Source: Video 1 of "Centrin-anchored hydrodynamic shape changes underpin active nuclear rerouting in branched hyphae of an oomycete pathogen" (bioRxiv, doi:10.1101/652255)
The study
The authors make transgenic P. palmivora strains with fluorescent labels and use time-lapse confocal imaging to follow nuclei in germinating cysts, during infection of Nicotiana benthamiana, and in hyphae grown in culture.

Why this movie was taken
It is the first, descriptive recording of cysts (encysted zoospores) germinating and their germ tubes growing in an exploratory way at the surface of N. benthamiana seedling roots, with no drug treatment. The strain, LILI-td-NT, expresses cytoplasmic tdTomato (red, fills cysts and germ tubes) and nuclear-localized mTFP1 (nuclei, appearing whitish here). Colours are false colours. The paper does not say what the faint pale signals outside the red structures are. Single panel, after an opening title card. Each frame is a projected confocal z-stack; stacks were taken every 5 min. A printed clock reads 245 min at frame 42; its zero point is not stated. Scale bar 10 µm.

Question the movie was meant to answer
Where are the nuclei in the cyst and germ tube over time, and does their number, shape or position change as the germ tube grows?

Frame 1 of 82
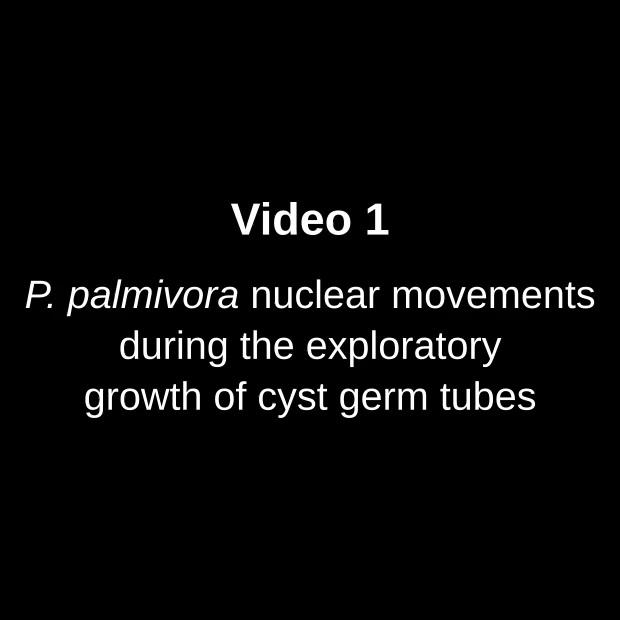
Phytophthora palmivora infects roots through zoospores, wall-less swimming cells that are usually uninucleate. On reaching a host they shed their flagella, build a wall and become round cysts. A cyst has little outside supply at first, so it germinates on stored reserves: turgor and vesicle delivery to the tip push out a germ tube, which explores the root surface until, in successful infections, it forms an appressorium and penetrates. In many tip-growing germlings the cytoplasm advances with the tip while vacuoles fill the rear and the cyst empties. The nucleus must then leave the cyst too, probably carried by microtubules, actin or bulk cytoplasmic flow. Oomycete hyphae are coenocytic, so nuclei can multiply without cross-walls forming between them, but whether division begins this early is an open question here.

In strain LILI-td-NT, cytoplasmic tdTomato reports where living cytoplasm lies, and nuclear-localized mTFP1 reports each nucleus. Together they can show whether a nucleus keeps pace with the tip, squeezes through the tube, or divides. With no drug present, this is the untreated behaviour.

The state of the cysts is not yet known: this frame is only the title card, which announces nuclear movements during exploratory growth but shows no cell.

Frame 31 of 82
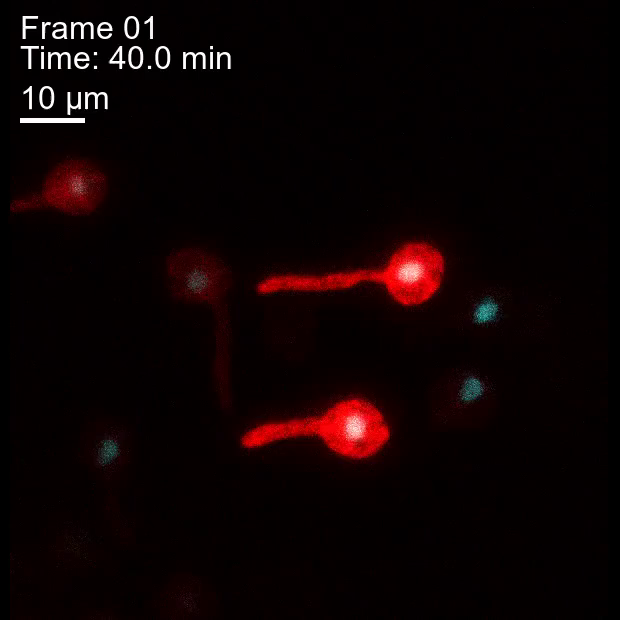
Germination is already under way, and tube growth has run ahead of nuclear movement: the cysts have sent out germ tubes while keeping their nuclei. In each of the two brightest germlings, mTFP1 marks a single compact nucleus in the cyst body, though the tubes have reached about 20 and 13 µm. Two dimmer germlings show the same arrangement. So early tip extension does not require a nucleus in the tube; proteins and mRNAs already in the cytoplasm probably sustain it.

tdTomato fills both cyst and tube, so cytoplasm has entered the tube but the cyst has not yet emptied behind a large vacuole. Each nucleus, about 3–4 µm across, is wider than the roughly 2–2.5 µm tube and will probably have to elongate to enter. What holds it back, anchoring or simply not yet being pulled, cannot be told here.

The isolated mTFP1-like spots may be nuclei of cysts with weak tdTomato, but their identity is unconfirmed.

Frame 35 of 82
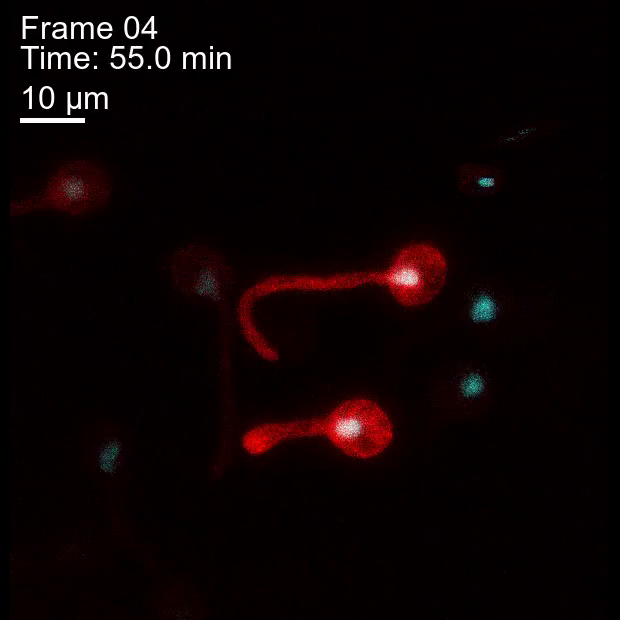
Nuclei are now moving toward the germ tubes, while the tubes follow different paths. In both bright germlings, mTFP1 has shifted from the cyst centre to the tube side; in the longer one the nucleus sits at the tube mouth and narrows toward it. That shape suggests pulling along cytoskeleton, though cytoplasmic flow could also draw it in. Each germling still has one nucleus, with no sign of division.

The longer tube gained about 14 µm in 15 min, nearly 1 µm/min, and curved back while its older part kept its course, so the apex steered by relocating wall and membrane delivery. The shorter tube barely lengthened; its tip swelled instead, with tdTomato concentrated there. This may be early appressorium formation or a growth pause. Because the nucleus approaches the neck in both, its movement is not simply tied to elongation rate.

tdTomato dims in the longer germling, through dilution or bleaching; a large vacuole is not evident.

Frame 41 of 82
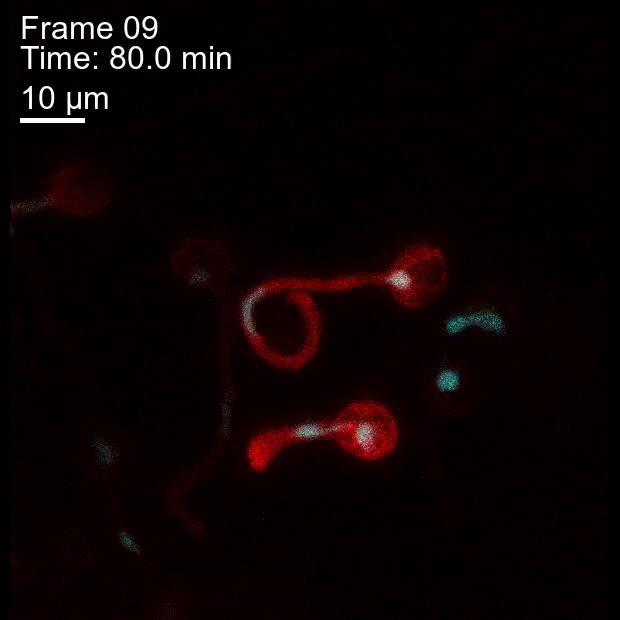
The germlings are dividing their nuclei and sending one daughter into the tube while the other stays in the cyst. In the looping germling, mTFP1 already stretches into the tube at 60 min, forms two masses by 70 min and two separate nuclei by 75 min, each with about half the original signal. The short germling follows, its nucleus drawn into a dumbbell at 75 min and at 80 min into two masses joined by a thin strand. mTFP1 stays confined throughout, which fits the closed mitosis known in oomycetes, with an intranuclear spindle.

So the narrowing seen earlier was probably the start of division, not whole-nucleus migration. Dimmer germlings also gain a tube nucleus between about 60 and 80 min, and one isolated nucleus becomes a dumbbell at 80 min, but another stays single. Timing is thus loosely similar rather than locked to one clock.

In the looping germling, the daughter lengthens to about 7 µm and travels at roughly 1.3 µm/min, faster than the tip's average, so motor-driven transport is likely, though flow could contribute. tdTomato clears from part of that cyst, probably an expanding vacuole. The swollen-tipped tube barely grows, so division does not require rapid extension.

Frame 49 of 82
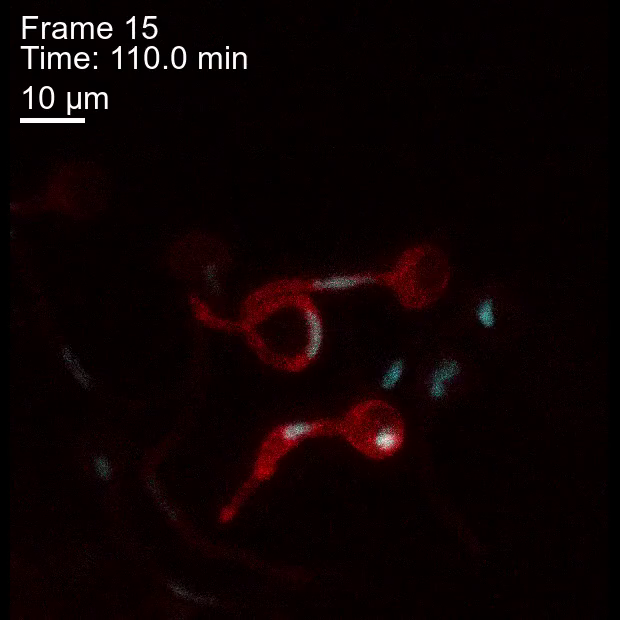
With division finished, the germlings now place their two nuclei differently. In the looping germling the cyst daughter leaves too: mTFP1 slips through the neck by 90 min and stretches to about 9 µm inside the tube, so both nuclei now lie in the tube and this cyst is anucleate. Both moved quickly until about 90–95 min, the leader at roughly 1 µm/min, then nearly stalled while the tip crossed its own tube and grew on. Steady bulk flow explains that poorly; intermittent cytoskeletal transport or anchoring is likelier.

In the short germling the thin strand is gone by 85 min, so separation is complete. The cyst daughter moves to the side away from the tube, next to a region poor in tdTomato that may be a vacuole, and is still there at 110 min; the elongating spindle or that vacuole may have pushed it. The swollen tip sends out a narrow extension: a growth pause, or an appressorium-like swelling with a new outgrowth, which cannot be distinguished here.

The isolated mTFP1 dumbbell becomes two bodies of about half its signal each, suggesting that these spots are nuclei of barely visible germlings.

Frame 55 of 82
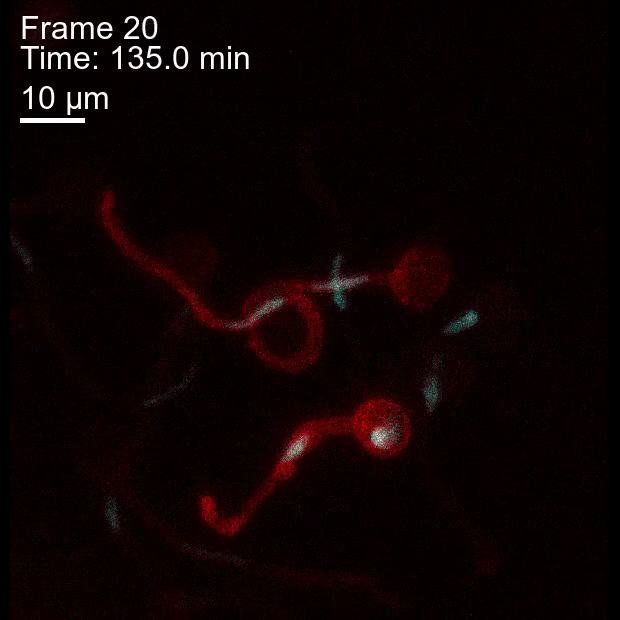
The germlings move each nucleus independently, now that division is over. In the looping germling the leading mTFP1 nucleus, nearly stalled at 110 min, speeds up to almost 1 µm/min by 130–135 min, passes around the loop and enters the newer tube. Its sister stays put near the empty cyst, about 9 µm long. Bulk flow alone would hardly advance one and not the other; local cytoskeletal pulling and anchoring are likelier. The tip gains about 22 µm, the leader about 12 µm, so extension still outpaces nuclear supply.

In the short germling the cyst nucleus now roams within the cyst, crossing it by 125 min and returning by 135 min: it is not fixed, perhaps displaced by cytoplasmic streaming or a vacuole. The tip hooks sharply while growing slowly, probably searching the surface; no clear appressorium has formed.

One daughter of the isolated nucleus that divided at 80–85 min stretches to about 10 µm and travels roughly 1 µm/min, crossing over the looping tube in projection, while its sister stays behind. Such thread-like travel supports a nucleus inside a barely labelled tube.

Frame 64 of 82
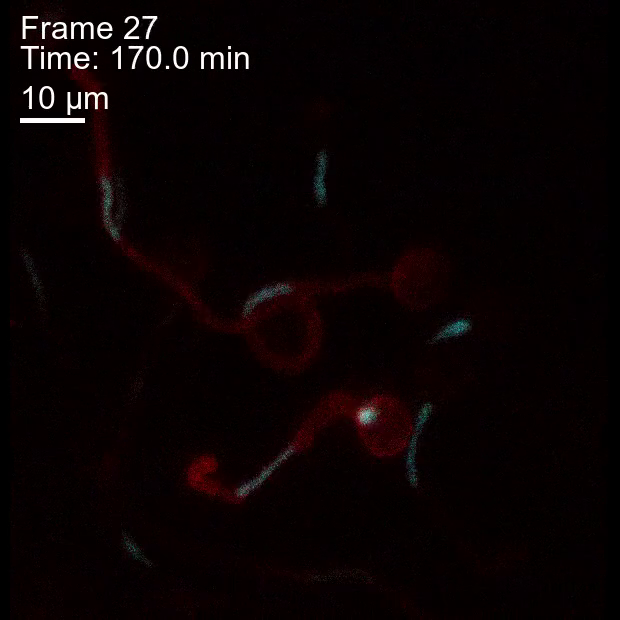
The germlings are now bringing nuclei forward in separate bursts. In the looping germling the leading nucleus travels about 1 µm/min until 160 min, faster than the tip's roughly 0.75 µm/min, so it narrows the gap, reversing the earlier trend. It then slows, while its sister, almost parked until 160 min, jumps about 7 µm into the start of the loop by 165 min. This supports local pulling and release, probably by cytoskeletal motors, over shared bulk flow.

In the short germling, the tube nucleus enters the narrower outgrowth as a teardrop, leading end first, then becomes an 11 µm thread, probably pulled from the front and squeezed by the tube. The cyst nucleus crosses to the neck by 150 min and lingers there, still compact. The tip curls and swells, but an appressorium remains unproven.

Each germling still has two nuclei, so no second division is seen. The faint mTFP1 strand beside the leader probably belongs to a neighbouring germling.

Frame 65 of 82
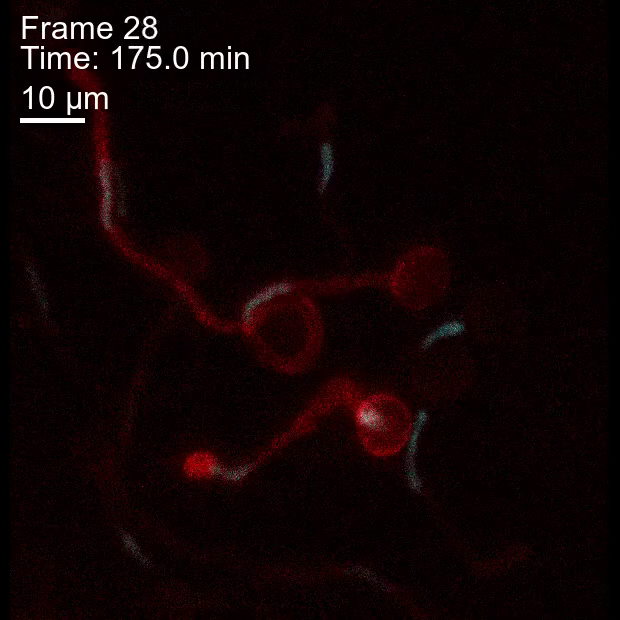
The short germling has drawn its tube nucleus up to the base of its tip and is rounding that tip into a bulb. In 5 min the mTFP1 thread's rear advances about 7 µm, more than its front, so the nucleus shortens from about 11 to 6–7 µm. It has probably relaxed after a pull, or is piling up where the tube turns. The hooked apex now appears as a tdTomato-rich bulb nearly 5 µm wide, and the distal tube has shifted sideways. This fits an appressorium-like swelling, but a hook turned end-on would look similar. The cyst nucleus stays near the neck.

In the looping germling the leader creeps at about 0.5 µm/min while its sister is parked again, so its jump was a single burst.

tdTomato returns everywhere at once to its level of 165 min, so the single dim stack at 170 min was an imaging dip and not a change in expression or cytoplasm. Faint tubes again run on from two isolated nuclei, strengthening the view that these belong to weakly labelled germlings.

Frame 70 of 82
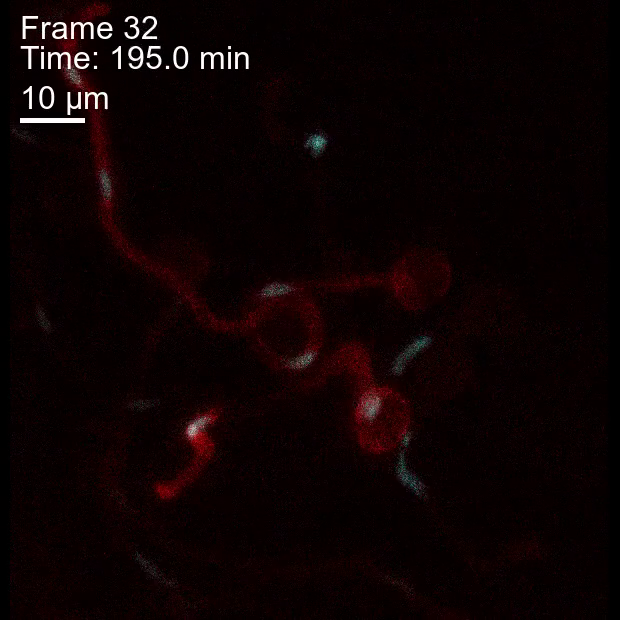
The looping germling enters a second round of nuclear division, going from two nuclei to four. Its leading nucleus, a thread of 9–10 µm at 185 min, has become two mTFP1 bodies about 14 µm apart by 190 min, the rear one with about half the earlier signal. A neighbour's nucleus that had run alongside crosses the tube at 180 min and is clear of it by 185 min, so it does not explain the pair. The sister is still a long thread around the loop at 190 min, but by 195 min two shorter bodies, again about half as bright each, lie half a loop apart. In Phytophthora infestans hyphae nuclei divide asynchronously (PMC3038932), so this near-simultaneous division suggests a cue shared through the young germling's continuous cytoplasm. Elongating spindles and then motors probably separate the daughters.

The short germling does not follow, so timing is not common to all germlings. Its cyst nucleus stretches into the neck by 185–190 min, then withdraws and rounds up, showing that entry is reversible.

Its bulb does not end growth: a tube emerges by 180 min, reaching roughly 10 µm, while the tube nucleus stays at the bend. An appressorium is not excluded, because those of P. infestans occasionally send out new outgrowths (PMC5306229), but a growth pause is at least as likely. tdTomato fades behind the new tip, through lost focus or vacuolation.

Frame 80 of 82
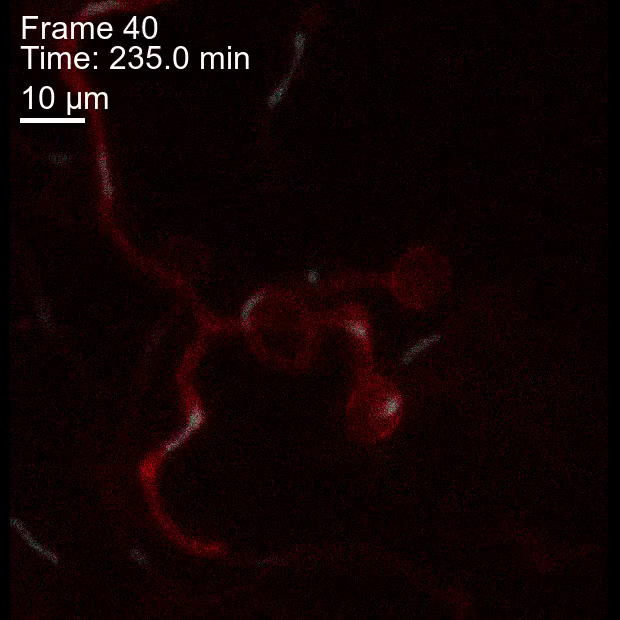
The short germling divides its cyst nucleus about 35 min behind the looping one, so timing is set germling by germling. The nucleus re-enters the neck by 210 min and at 225 min lies wholly inside it as a rod about 6 µm long, leaving the cyst briefly empty. At 230 min two bodies about 10 µm apart lie in neck and cyst, each with about half its mTFP1, and by 235 min the front one reaches the tube's first bend. The tube nucleus stretches forward with its full signal, so it has not divided.

A barely labelled neighbour divides its parked rear nucleus too. It stretches across the short germling's cyst at 215 min; one half-bright daughter then slips past the neck and over the looping tube by 230 min, along the path its sister nucleus took earlier, probably inside the same faint tube.

The short germling's tip pauses and swells until about 215 min, then grows roughly 0.7 µm/min, leaving the swelling behind. The middle tube is visible again, so its fading was mostly a matter of focus.

In the looping germling, one loop daughter leaves after 215 min, averaging about 2 and peaking near 3 µm/min. The rear one retreats about 10 µm toward the empty cyst by 205 min, then returns to the loop. Such opposed movements favour bidirectional cytoskeletal transport over steady flow.

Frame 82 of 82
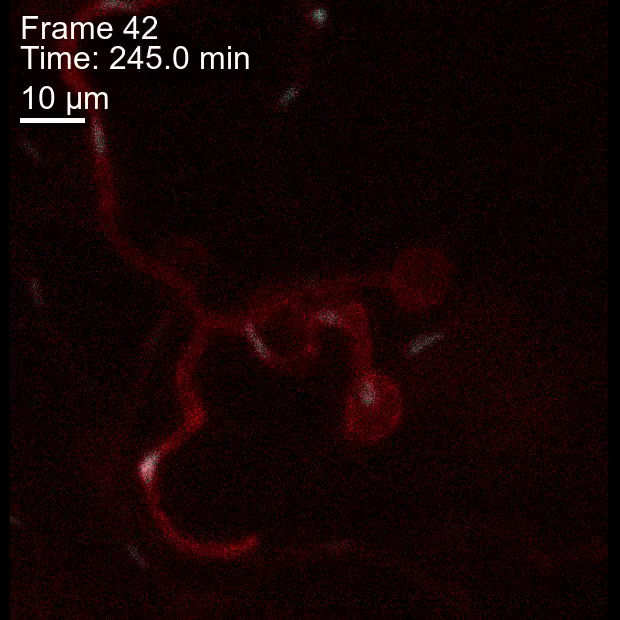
The barely labelled neighbour now divides its front nucleus as well, about 20 min after its rear one. Its roughly 11 µm mTFP1 strand with thickened ends at 235 min becomes two bodies about 12–13 µm apart by 240 min, nearly equal in signal, which remain separate at 245 min. This fits late spindle elongation and daughter separation, and shows that nuclei of one germling need not divide together, as in hyphae of P. infestans (PMC3038932).

In the short germling, the tube nucleus stretches between two bends, then gathers into one compact mass at the next swelling after advancing about 8 µm. It was therefore squeezing forward, with no division visible. The body in the first bend advances about 4–5 µm, while the cyst nucleus moves to the neck and lingers. Their persistence supports a count of three nuclei. The tip slows to about 0.5 µm/min and curves, with no appressorium visible.

In the looping germling, a nucleus in the outgoing tube advances about 5 µm, then stalls, while the loop nucleus shifts about 9 µm and partly returns. Such independent, reversible movements again favour local cytoskeletal transport, probably motor-driven, although no motor is labelled.

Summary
Cysts of *P. palmivora* germinate by polarized tip growth, and their nuclei follow in independent bursts. At about 40 min, tdTomato-filled tubes had already formed while each bright cyst kept one compact mTFP1 nucleus. Nuclei moved to the tube side by about 55 min, then divided: the looping germling had two by 75 min, and the short germling separated its two by 85 min. The looping cyst lost its remaining nucleus through the neck by about 90 min, while the short germling's cyst was emptied only briefly, at 225 min. Tips grew at up to about 1 µm/min, curving, pausing and swelling; no appressorium was confirmed. Nuclei stretched into threads of about 9–11 µm, travelled at about 1–2 µm/min with a peak near 3, stalled and sometimes reversed, so local motor-driven transport along the cytoskeleton is more likely than steady flow alone. A second division gave four nuclei in the looping germling by 195 min and three in the short one by 230 min; mTFP1 per body about halved, as expected if one nucleus becomes two.

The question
The nucleus starts in the cyst (frame 31), moves to the tube mouth (35), and after division nuclei occupy cyst and tube, or the tube alone (41, 49, 55). Their number rises as the tube grows: one to two (41, 49), then to four (70) or three (80, 82). Shape switches between compact, teardrop and thread (55, 64, 65, 82). Position changes in uneven, partly reversible steps. The movie answers clearly for position, shape and the first division, and well for the second, because neighbouring nuclei that cross the bright germlings can be followed and set aside. It is limited because nuclei leave the field and only two bright germlings and one faint one were followed in detail. It does not identify the driving force.

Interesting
First, division timing differed between germlings, by about 35 min in the second round, and sometimes within one. Within the looping germling both nuclei divided nearly together, but a faint neighbour divided its rear nucleus about 20 min before its front one, and in the short germling only the cyst nucleus divided. Nuclei in hyphae of *P. infestans* divide asynchronously (PMC3038932), so local control may be replacing a cue shared through the cytoplasm. I am fairly confident of the timing in these three germlings, but not of the cause; a histone marker, a spindle marker and imaging every minute would test it.

Second, sister nuclei in one tube moved independently and sometimes in opposite directions, and the short germling's cyst nucleus entered the neck and withdrew by 195 min. This suggests local pulling and anchoring. I am confident of the movements, but only moderately of the cause; separate actin and microtubule inhibition, with tracer particles to measure flow, could distinguish it from streaming.

Third, the short germling repeatedly swelled at its tip, then regrew and left the swellings behind (frames 65, 70, 82). These may be growth pauses or appressoria that failed to penetrate; in *P. infestans*, full-grown appressoria occasionally send out new outgrowths (PMC5306229). The sequence is fairly certain, its meaning is not; appressorium markers and comparison with inert surfaces would help.

